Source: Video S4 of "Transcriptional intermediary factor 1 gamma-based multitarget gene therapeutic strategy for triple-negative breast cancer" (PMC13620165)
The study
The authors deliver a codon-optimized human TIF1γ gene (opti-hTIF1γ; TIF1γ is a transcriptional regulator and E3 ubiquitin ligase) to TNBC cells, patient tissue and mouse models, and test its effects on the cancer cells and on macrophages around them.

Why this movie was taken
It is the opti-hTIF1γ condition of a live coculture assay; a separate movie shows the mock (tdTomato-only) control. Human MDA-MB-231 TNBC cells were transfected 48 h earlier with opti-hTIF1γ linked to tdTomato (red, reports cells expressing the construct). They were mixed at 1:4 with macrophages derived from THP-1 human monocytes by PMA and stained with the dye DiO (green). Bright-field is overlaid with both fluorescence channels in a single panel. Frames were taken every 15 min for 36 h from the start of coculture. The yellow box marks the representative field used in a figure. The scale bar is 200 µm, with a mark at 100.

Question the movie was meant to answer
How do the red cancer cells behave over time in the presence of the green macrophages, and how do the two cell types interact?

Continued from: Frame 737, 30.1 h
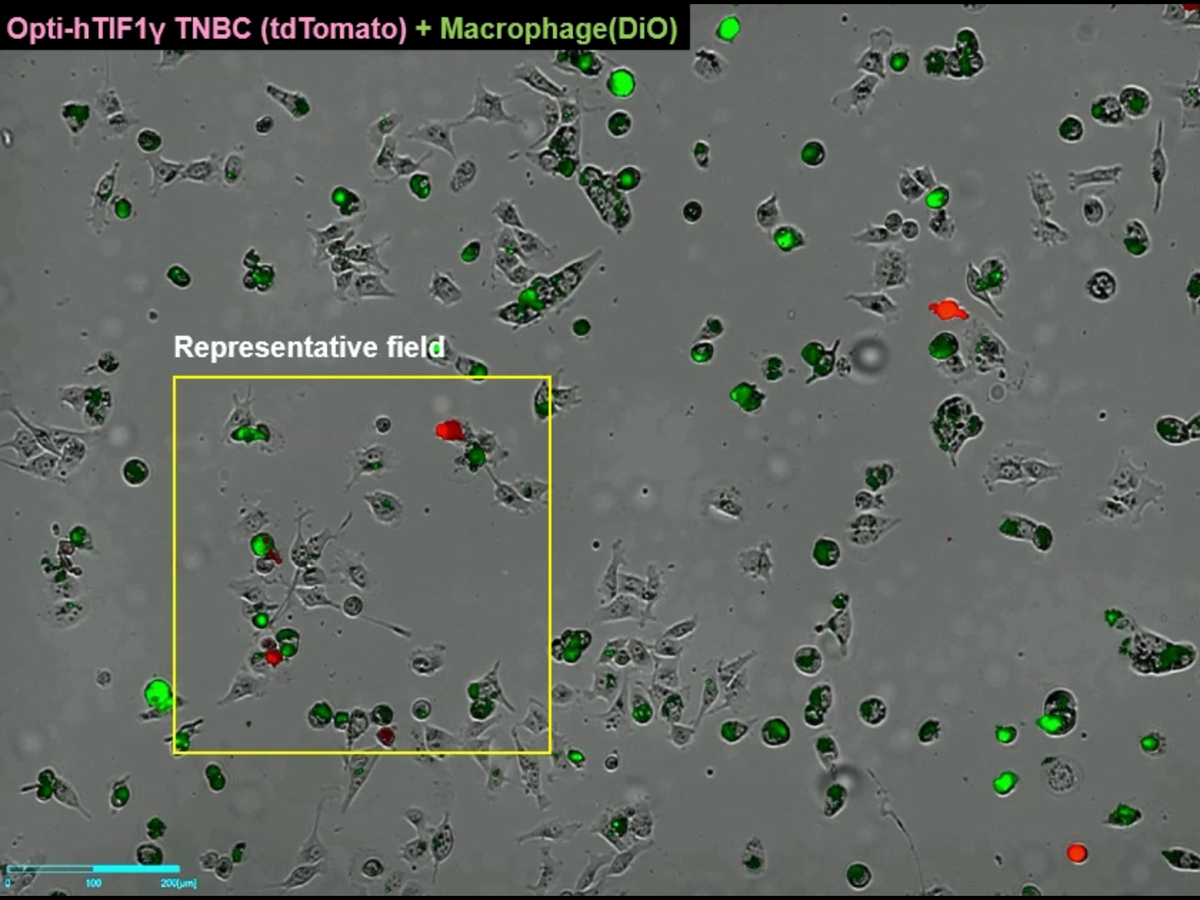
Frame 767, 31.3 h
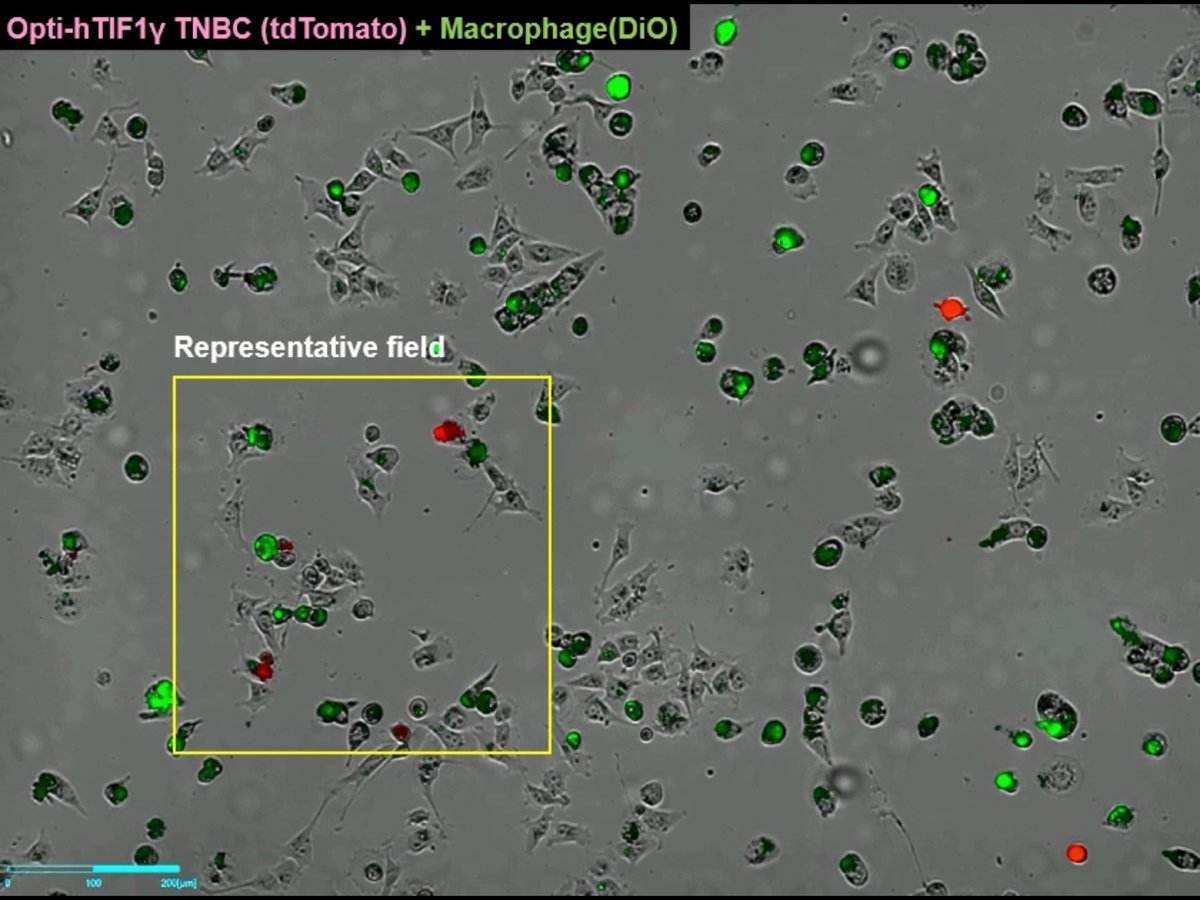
The two dying cancer cells in the representative field are now being slowly degraded or cleared, a third keeps losing signal, and only the spiky and lower-right cells stay fully bright. At the field's lower left, the tdTomato remnant dims slightly as its DiO-positive contact moves away, so that neighbour did not carry off the bulk of the signal; the small round partner stays attached and keeps its tdTomato speckles. The central remnant rounds into a dim body against its DiO-positive contact, and uptake remains unproven. The upper-field cell, still compact, is now about 40% dimmer than at 27.4 h, which fits gradual leakage or loss of expression in an ailing cell better than rupture.

The spiky cell extends and withdraws knobs, then rounds with thin projections by 31.3 h, losing no visible tdTomato. Below it, a DiO-positive cell comes to lie within a spread neighbour's outline by 31.1 h. They may simply overlap, but engulfment could also transfer DiO, a caution against equating dye with macrophage identity.

The two small unlabelled bodies above separate and respread by 31.1 h, supporting mitosis. Nearby, another unlabelled cell leaves one DiO-positive cell and crawls about 50 µm to touch another.

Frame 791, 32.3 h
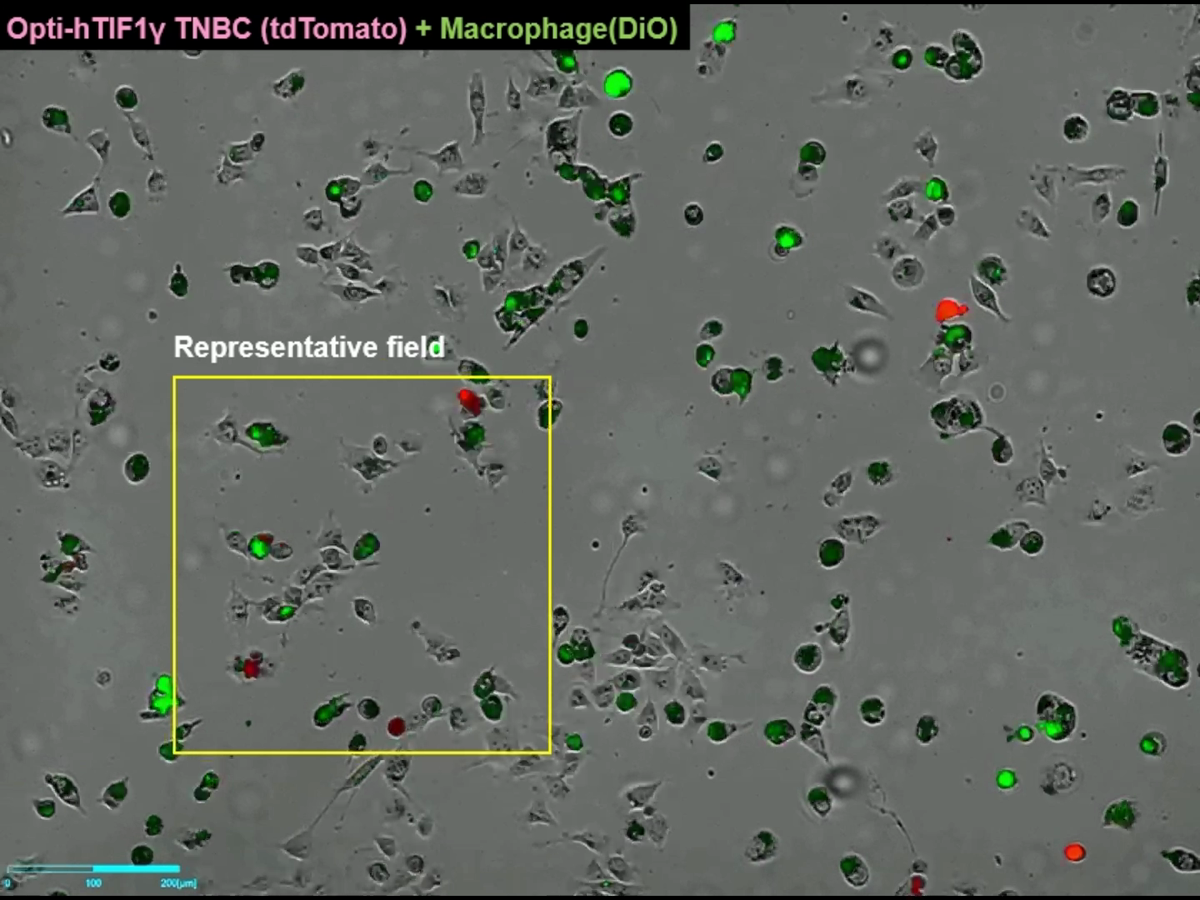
The central remnant in the representative field is probably being engulfed. Still bulging from the side of its DiO-positive contact at 31.8 h, it slides onto that cell and by 32.3 h forms a cap pressed into its round outline; a remnant lying over the cell would look similar, so enclosure is not yet proven. At lower left, the spread neighbour draws in its processes by 31.8 h, and the dim tdTomato piece now lies among small, ruffled, granular bodies with faint DiO, including its speckled partner. That could be uptake or cells gathered around sticky debris.

At the field's lower edge, the angular tdTomato body becomes smoothly round with an even signal. A whole cell that keeps changing shape is likelier than a disintegrating remnant, and premitotic rounding cannot be excluded.

The upper-field cell moves roughly 40 µm along with its DiO-positive partner, its displayed signal now little more than half that at 27.4 h, while the spiky cell broadens against another; only the spiky and lower-right cells stay bright. In the central cluster, DiO-positive bodies shift about 100 µm as spread neighbours align and elongate, suggesting they are towed through adhesions. A tdTomato-positive body also enters at the bottom edge.

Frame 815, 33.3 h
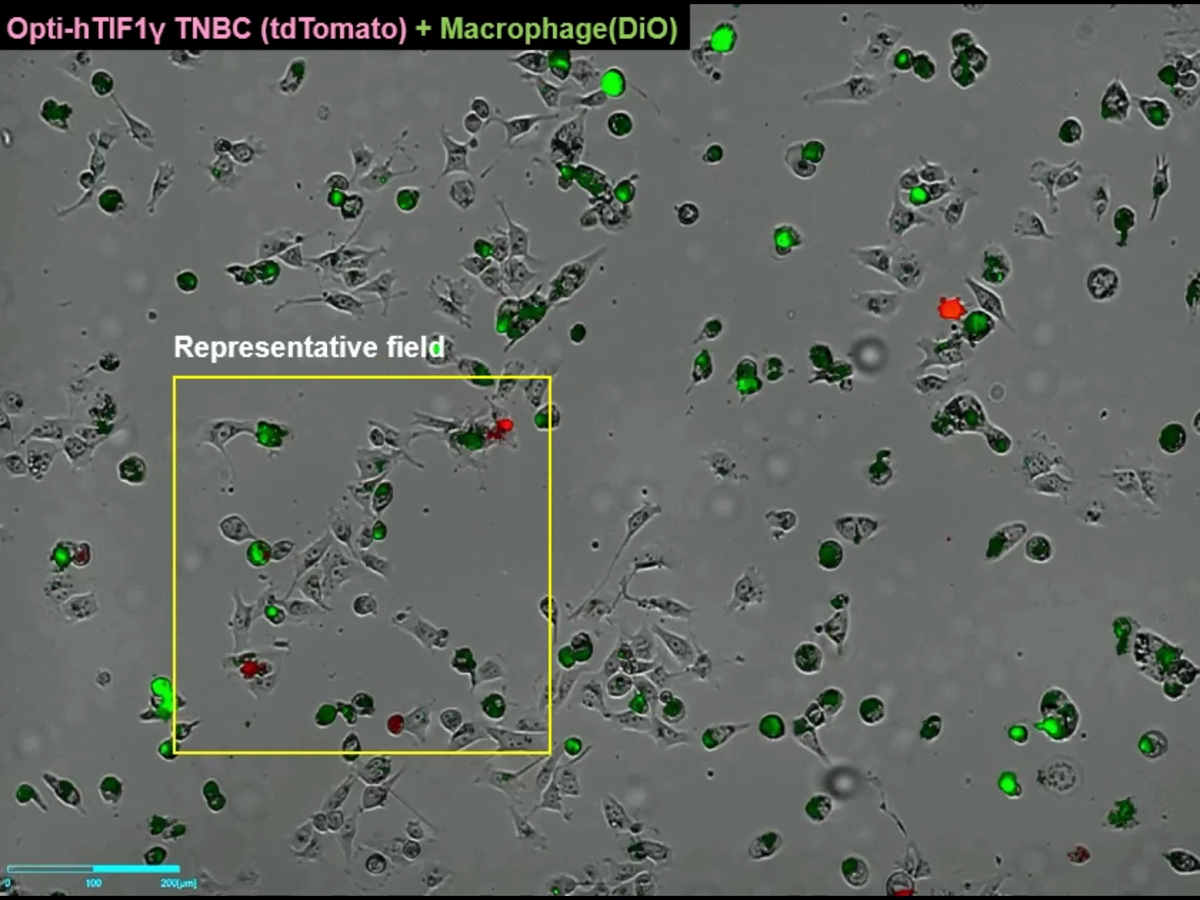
One of the last two bright cancer cells collapses, an already fading one breaks up, and the central remnant disappears inside a DiO-positive cell. The lower-right cell is intact at 32.5 h, small and dark by 32.6 h, and a dim speckled remnant by 33.3 h. So abrupt a loss fits membrane rupture and tdTomato leakage. No cell visibly touches it then, with the nearest DiO-positive cell about 50 µm away, so immediate contact killing or engulfment is unlikely. Construct toxicity, delayed damage from earlier contact and spontaneous death remain possible.

The upper-field cell, dimmed by nearly half, now loses its compact shape. It narrows from 32.6 h, becomes lobed by 33.1 h and ends as a small bright lobe with ragged tdTomato pieces overlapping its widely spread, DiO-positive partner. Piecemeal uptake is possible, though pulling could also shred a dying cell.

The central remnant lies within the round outline of its DiO-positive contact from 32.6 h, breaks into specks by 33.1 h and is almost gone at 33.3 h. This order, attachment then enclosure then loss, favours engulfment and digestion, although the bright DiO may mask weak tdTomato. The lower-left remnant stays compact among its granular neighbours. Only the spiky cell stays whole and bright.

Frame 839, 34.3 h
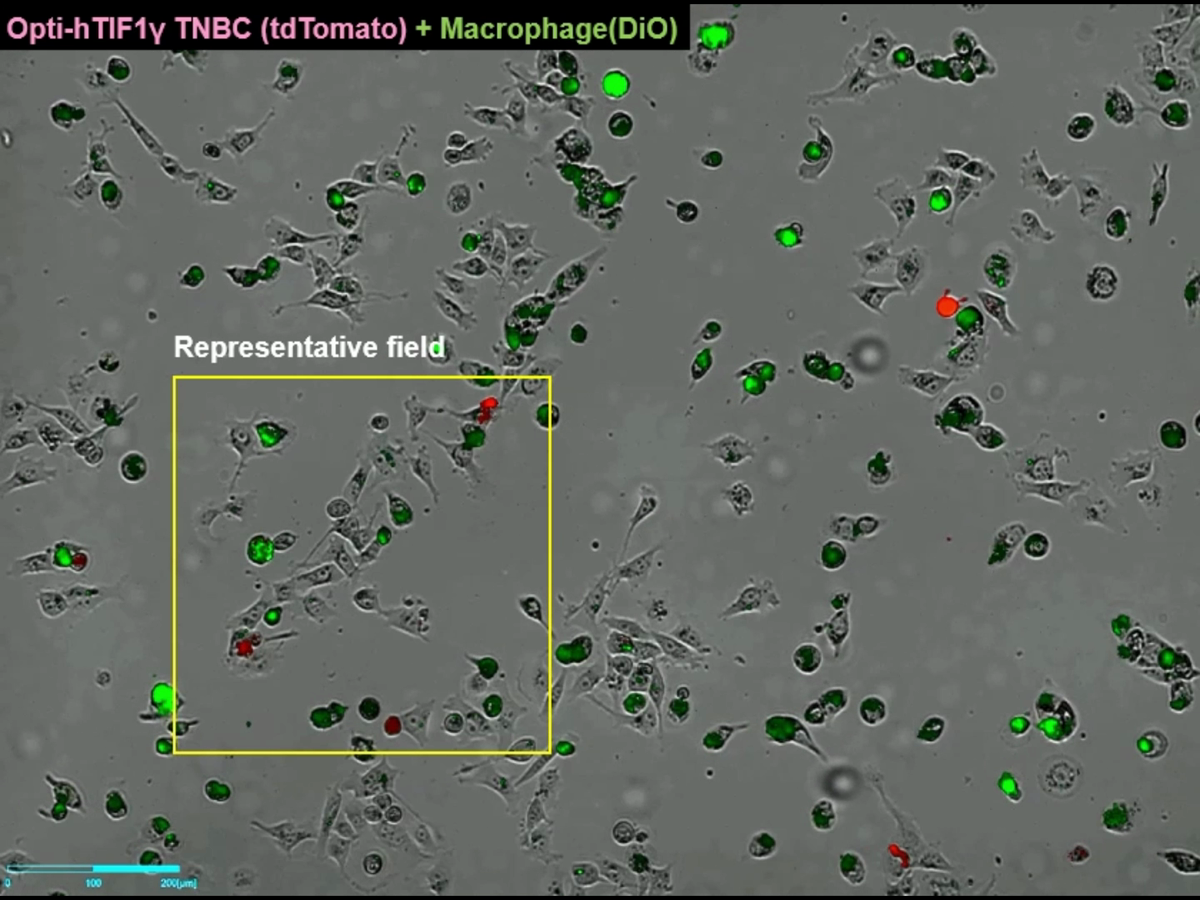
The surviving population keeps dividing while tdTomato debris is carried by spread cells. In the representative field, an unlabelled cell beside a DiO-positive one rounds by 33.6 h, becomes two-lobed by 33.8 h, and by 34.3 h has respread as what look like two small flat cells. This is probably mitosis of an untransfected cancer cell.

The lower-left tdTomato remnant travels a short way with its spread, granular neighbours as they reshape, keeping a crisp, lobed outline and its small tdTomato-speckled partner. Firm attachment would explain this as well as engulfment would, and any digestion is slow. The upper-field remnant instead shifts away from the DiO-positive body by 34.1–34.3 h and lies along other spread cells, so most of it was not taken up by that partner. At the bottom edge, bright tdTomato pieces move about 40 µm into view on a spread cell with a long process; attachment and internalization cannot be separated.

The spiky cell tapers, then rounds by 34.3 h, still bright against its DiO-positive contact, again favouring reversible blebbing or protrusion.

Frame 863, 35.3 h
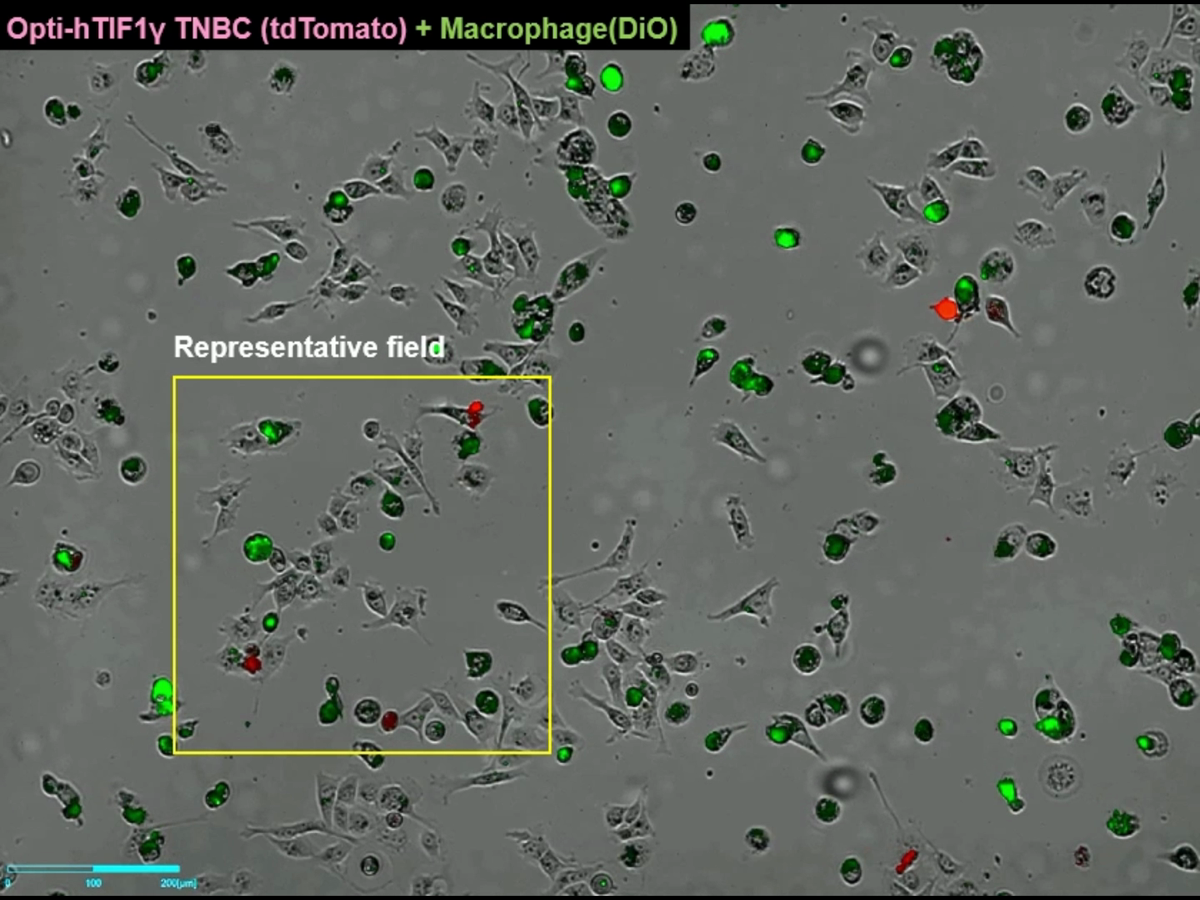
Untransfected cells keep multiplying while transfected debris is processed. In the representative field's central cluster, an unlabelled cell stays round through 34.6 h and becomes two smaller bodies by 34.8 h, with flattening cells in its place by 35.3 h. This probably marks another cancer-cell division, as PMA-treated macrophages should not divide. The surrounding chain meanwhile loosens as its cells withdraw processes.

Left of the field, the dim tdTomato body that lay beside a DiO-positive cell is pressed into the same rounded outline by 35.3 h. Early engulfment and simple overlap look alike at this stage. The lower-left remnant stays compact with its granular neighbours, so any digestion is slow, while the upper-field debris rides at the end of a spindle-shaped unlabelled cell, apparently towed.

The spiky cell turns from round to angular, still bright. A spindle-shaped neighbour just beyond its DiO-positive contact shows faint tdTomato specks from 35.0 h; material passed on from a cancer cell or debris is possible, as is weak expression of its own.

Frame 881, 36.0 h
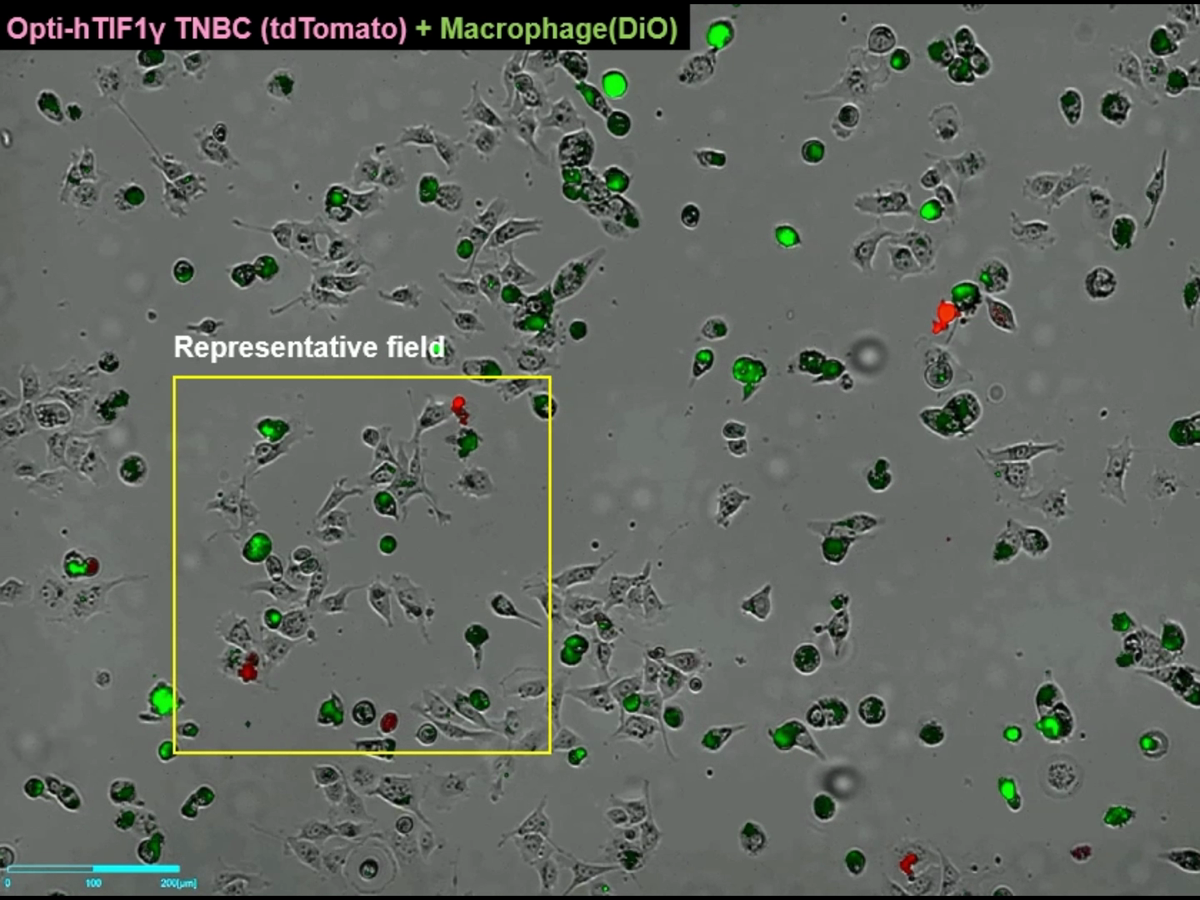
Clearance remains incomplete at the end of the recording. Left of the representative field, the dim tdTomato body bulges from its DiO-positive partner by 35.8 h and sits beside it at 36.0 h, which argues for overlap or attachment rather than engulfment, though expulsion is possible. The lower-left remnant stays with its speckled partner at the rim of its granular neighbours, still compact, while the upper-field debris stretches into a lobe and trailing pieces, apparently pulled between a spindle-shaped cell and the DiO-positive body. At the bottom edge, the debris-bearing cell withdraws its process and flattens around the tdTomato, as attachment or uptake would allow.

The spiky cell, the last bright survivor, becomes ragged by 36.0 h; another bleb or early fragmentation is possible. To the right of the field, an unlabelled spindle-shaped cell rounds by 35.8 h and forms two bodies by 36.0 h, probably dividing.

Most bright transfected cells were thus lost while unlabelled cells multiplied; only the control can test whether TIF1γ caused this.

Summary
Cancer cells expressing opti-hTIF1γ shared the dish with DiO-stained macrophages that touched, held and released them, and probably engulfed some that were failing. By 6.9 h several small or dim tdTomato cells had faded or fragmented; at 7.0–7.5 h a dim one disappeared as a separate cell into a DiO-positive cell, and its tdTomato lasted there until about 16 h. A long truce followed: seven bright cells survived to about 26.6 h without visible division, though one drifted largely out of view. They rounded, blebbed or were towed by neighbours, and contacts formed and broke without visible loss of tdTomato.

Between 26.7 and 32.6 h, five of the seven failed, and the one at the corner probably did too. The upper-right and lower-right cells collapsed within about half an hour or less; the central cell faded within an hour; the lower-left cell darkened as it broke up; the upper-field cell faded over five hours before fragmenting. The central remnant then vanished inside a DiO-positive cell (32.3–33.5 h), while other debris stayed attached to neighbours. The last bright survivor was ragged at 36.0 h. Meanwhile unlabelled cells, probably untransfected cancer cells, migrated and apparently divided.

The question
Partly answered. The movie shows that most bright transfected cells stop spreading, do not visibly divide and are eventually lost: compare 17.8 and 26.4 h with 31.3 and 36.0 h. Contact with DiO-positive cells is common and usually reversible. Two engulfments are probable (7.0–7.5 h and 32.3–33.5 h), both of dim or dying cells; I saw no cup closing around an intact bright cell. Death followed by clearance therefore fits better than uptake of healthy cells. The authors' mock coculture looks different over the same 36 h: its bright cells spread, at least one appears to divide, and their number goes from 22 to about 30 and holds, against seven falling to one here. In their opti-hTIF1γ movie without macrophages (24–56 h after transfection), many bright cells also become small and round. Both favour an effect of the construct on the cancer cells themselves. That macrophage-free movie ends before the time when cells are lost here, so it cannot show whether macrophages contribute to the killing, and each condition is a single movie.

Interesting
1. The failures cluster at 26.7–32.6 h, about 75–81 h after transfection, and the lower-right cell collapsed at 32.6 h with no visible neighbour touching it. An intrinsic clock, such as accumulating construct toxicity, could contribute. The upper-field cell, however, began to fade just as a DiO-positive cluster reached it. Moderate confidence in the clustering, low in the cause. Test: image past 80 h without macrophages, with caspase and membrane-integrity dyes and a catalytically inactive TIF1γ.

2. Bright cells never convincingly divided while unlabelled ones did. TIF1γ could arrest the cycle; the mock coculture makes transfection stress alone less likely. Moderate confidence, given only seven cells. Test: a FUCCI cell-cycle reporter in opti-hTIF1γ and tdTomato-only cells.

3. Material passes between cells. DiO-speckled cells apparently divided at 18.1–18.3 and 20.8–21.0 h, although PMA should stop THP-1 division, and the small partner of the lower-left cell gained tdTomato from about 29.6 h. Dye may pass to cancer cells, or some THP-1 cells may still cycle. Low to moderate confidence. Test: a genetic macrophage label, CD45 staining and EdU, plus a pH-sensitive cargo dye to separate engulfment from attachment.

